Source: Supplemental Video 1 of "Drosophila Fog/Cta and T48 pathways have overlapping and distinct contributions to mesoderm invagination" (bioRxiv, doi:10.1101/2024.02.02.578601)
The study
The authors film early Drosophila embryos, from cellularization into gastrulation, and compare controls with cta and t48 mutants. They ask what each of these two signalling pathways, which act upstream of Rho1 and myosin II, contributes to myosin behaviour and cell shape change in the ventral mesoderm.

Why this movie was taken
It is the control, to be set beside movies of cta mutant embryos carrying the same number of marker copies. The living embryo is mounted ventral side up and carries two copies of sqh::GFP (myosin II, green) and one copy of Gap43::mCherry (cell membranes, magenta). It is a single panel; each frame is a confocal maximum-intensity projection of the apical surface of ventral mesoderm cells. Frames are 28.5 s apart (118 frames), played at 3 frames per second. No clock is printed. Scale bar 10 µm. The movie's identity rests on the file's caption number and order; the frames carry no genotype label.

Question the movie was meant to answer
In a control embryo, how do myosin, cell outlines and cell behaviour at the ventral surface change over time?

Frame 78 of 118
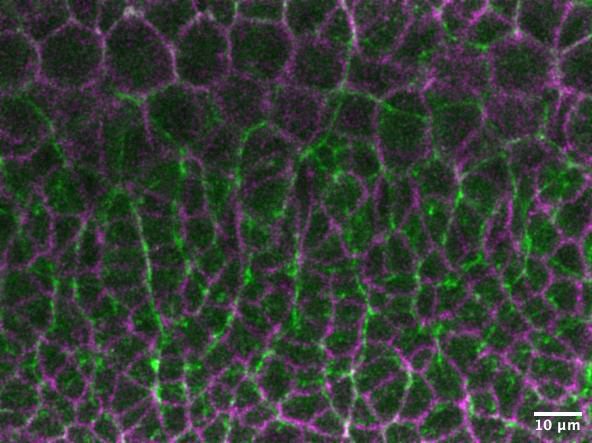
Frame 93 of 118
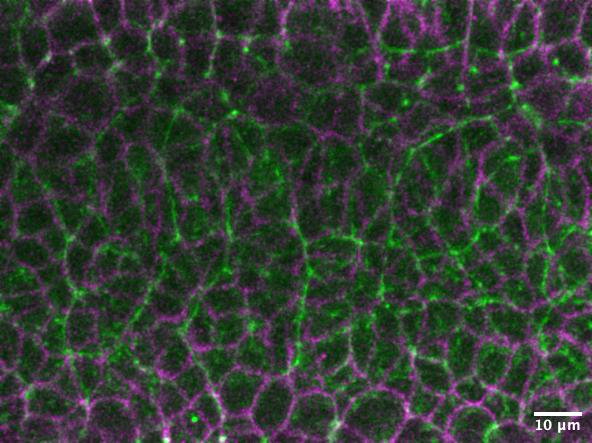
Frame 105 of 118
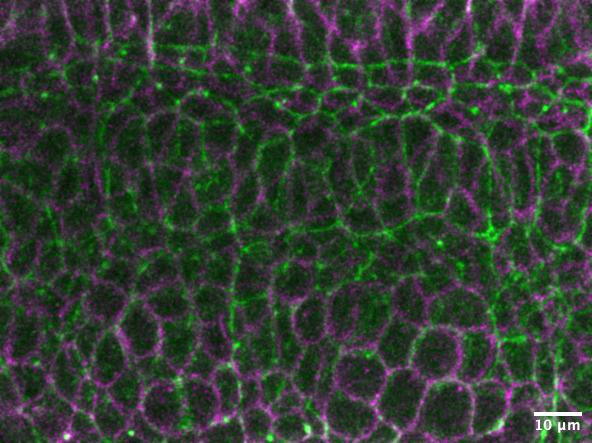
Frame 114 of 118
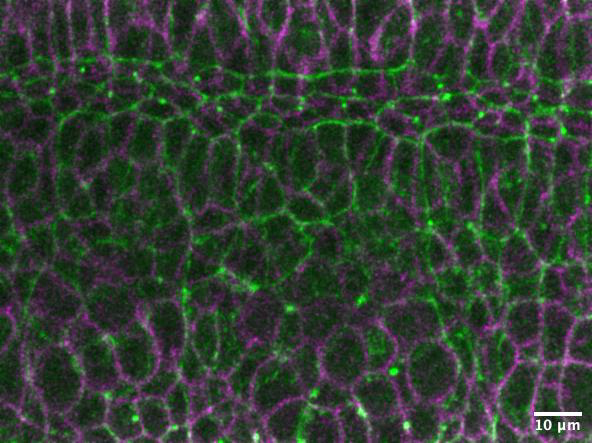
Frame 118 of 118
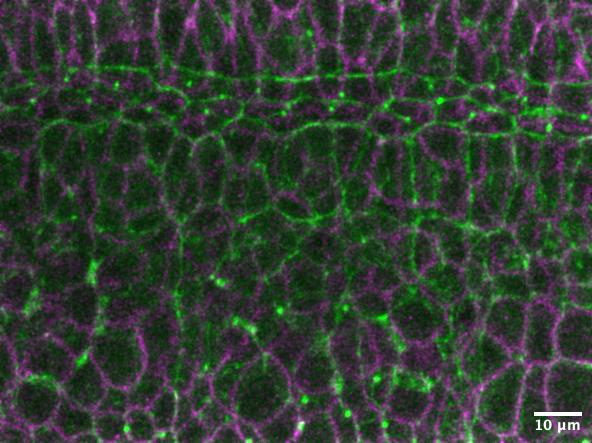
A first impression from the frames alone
A second axial myosin line forms inside the ectoderm, parallel to the midline border. Seen: besides the lines flanking the midline rows, another myosin line builds along the axis about 20 µm away. It is patchy at 97-101 and clearer by 107-118. Cells between it and the midline are long across the axis and show no clear cytokinetic bars. Beyond it lie small apices, then rounded and dividing cells. The notes describe only the lines flanking the midline rows. Known: mitotic domains and columnar neurectoderm fates run parallel to the midline. Inference: the line may mark a fate or mitotic-domain border, or may simply carry stress between dividing and non-dividing tissue.

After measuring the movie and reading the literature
A second myosin line runs beside the midline
On the one visible side of one control fly embryo, a lasting but patchy line of the motor protein myosin runs head-to-tail about 25-28 µm from the midline, close to where another paper places the edge of the innermost nerve-forming band of cells.

What cannot be tested comes first: there is no fate marker, no second control movie, no view of the opposite side and no cut or mutant. Everything below is one line, on one side, in one embryo.

After the mesoderm has sealed inside, the midline rows become flanked by known myosin cables (PMC12951602). The first reader saw another line in the neighbouring ectoderm. It is there. Re-fitted in each frame it scores 1.4-1.5 background SD from frame 94, against 0.5-0.9 in the strip inside it and 1.8-2.1 for the midline cables, with no matching membrane peak. The refutation test was that it might be unrelated borders changing from frame to frame. Traced at frame 106 and carried by tissue flow, it beat every shifted copy in 9 of 9 sampled frames, while nine other paths chosen the same way faded. It is patchy: 14-19 of 24 segments exceed 1 SD, against 2-7 inside but 7-14 outside, so the contrast with outer tissue is modest. It is measurable from about frame 86, earlier than reported.

Inside the line, cells are long across the axis and show no clear cytokinetic bars. Outside lie small apices, then rounding and dividing cells. I counted detections, not cells: about 10 inside, about 183 outside over a wider area.

What border is this? PMC11165716 places the ventral/intermediate neurectoderm border, approximately vnd/ind, at 30 µm from the midline 15 min after the first midline division; ventral cells there lengthen across the axis and mostly divide after 100 min. Midline cytokinesis is evident here by frame 80, and at frame 112 the line lies at 27.8 µm. Position, cell shape and division order agree, and I had measured the line before reading that cut-off. One measurement disagrees: a few bright objects 6-12 µm outside the line at frames 111-118 are early for an intermediate domain timed at 40-100 min. The distance also shrinks to 25.2 µm by frame 118.

So the line probably follows that border (0.6). Whether unlike fates build it, as at parasegment borders (PMC4915814), or stress between a lengthening strip and compressed neighbours does, is untested. Divisions mostly more than 15 µm away at onset weaken a contact effect, not long-range compression.

All five source figures were viewed and the text keyword-searched; none mentions the line. The searches surfaced no report of it, which is weak evidence. The cta movies are not comparable. The useful next step is vnd or ind staining with myosin.

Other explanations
1. Stress line between the lengthening ventral strip and compressed lateral tissue, with no fate-specific signal (about 0.35; it can coincide with the border). For: strip cells are long, apices beyond are small; PMC11165716 argues that dividing neighbours compress nearby domains. Against: the line is measurable from about frame 86, when nearby divisions are mostly more than 15 µm away; long-range compression is not excluded. 
2. Chance chain of head-to-tail borders aligned by convergence (about 0.15). For: 14-19 of 24 segments only, and outside bands reach 14 of 24 at frame 116. Against: 9 of 9 frames above shifted copies while 9 of 9 other chosen paths faded. 
3. Projection effect at the shoulder of the midline groove (about 0.06). For: only maximum projections are available. Against: no membrane peak; closed cell outlines in the strip. 
4. Noise, drift or display artefact (about 0.02). Against: shifted nulls, no brightness jump.

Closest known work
PMC11165716 (opened by passages) is nearest: a ventral/intermediate neurectoderm border at 30 µm, approximately vnd/ind, with ventral cells that lengthen across the axis and divide last. Same: position, stage, cell shape, division order. Left as new: myosin enriched in a line along that border; the passages read do not describe it, though its myosin movies may contain it. 
PMC12951602 (opened): myosin cables at the mesectoderm-ectoderm border. Same kind of axial cable; differs in being at the midline edge. 
PMC4915814 (passages): myosin at parasegment and within-parasegment borders, explained by unlike neighbours; those run across the axis. 
PMC10112930 (passages): Zasp52 in midline and placode cables; no second paramedian line in the passages read. 
Not reached: Foe 1989; Yu et al. 2021.

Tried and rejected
The early edge of stretched furrow-shoulder cells was rejected as the source: flow carries the line back to about y=300 at frame 61, while that edge lies near y=120-150 at frame 60 (tracking error grows). A first division count mixed cytokinetic bars with junctions and was replaced by a check, still imperfect. cta movies show late axial lines bounding elongated cells that cannot be matched to this one; they count neither way. A first optical-flow run failed for a software reason. Comb-like triplets in a check come from my own frame averaging over sideways drift.

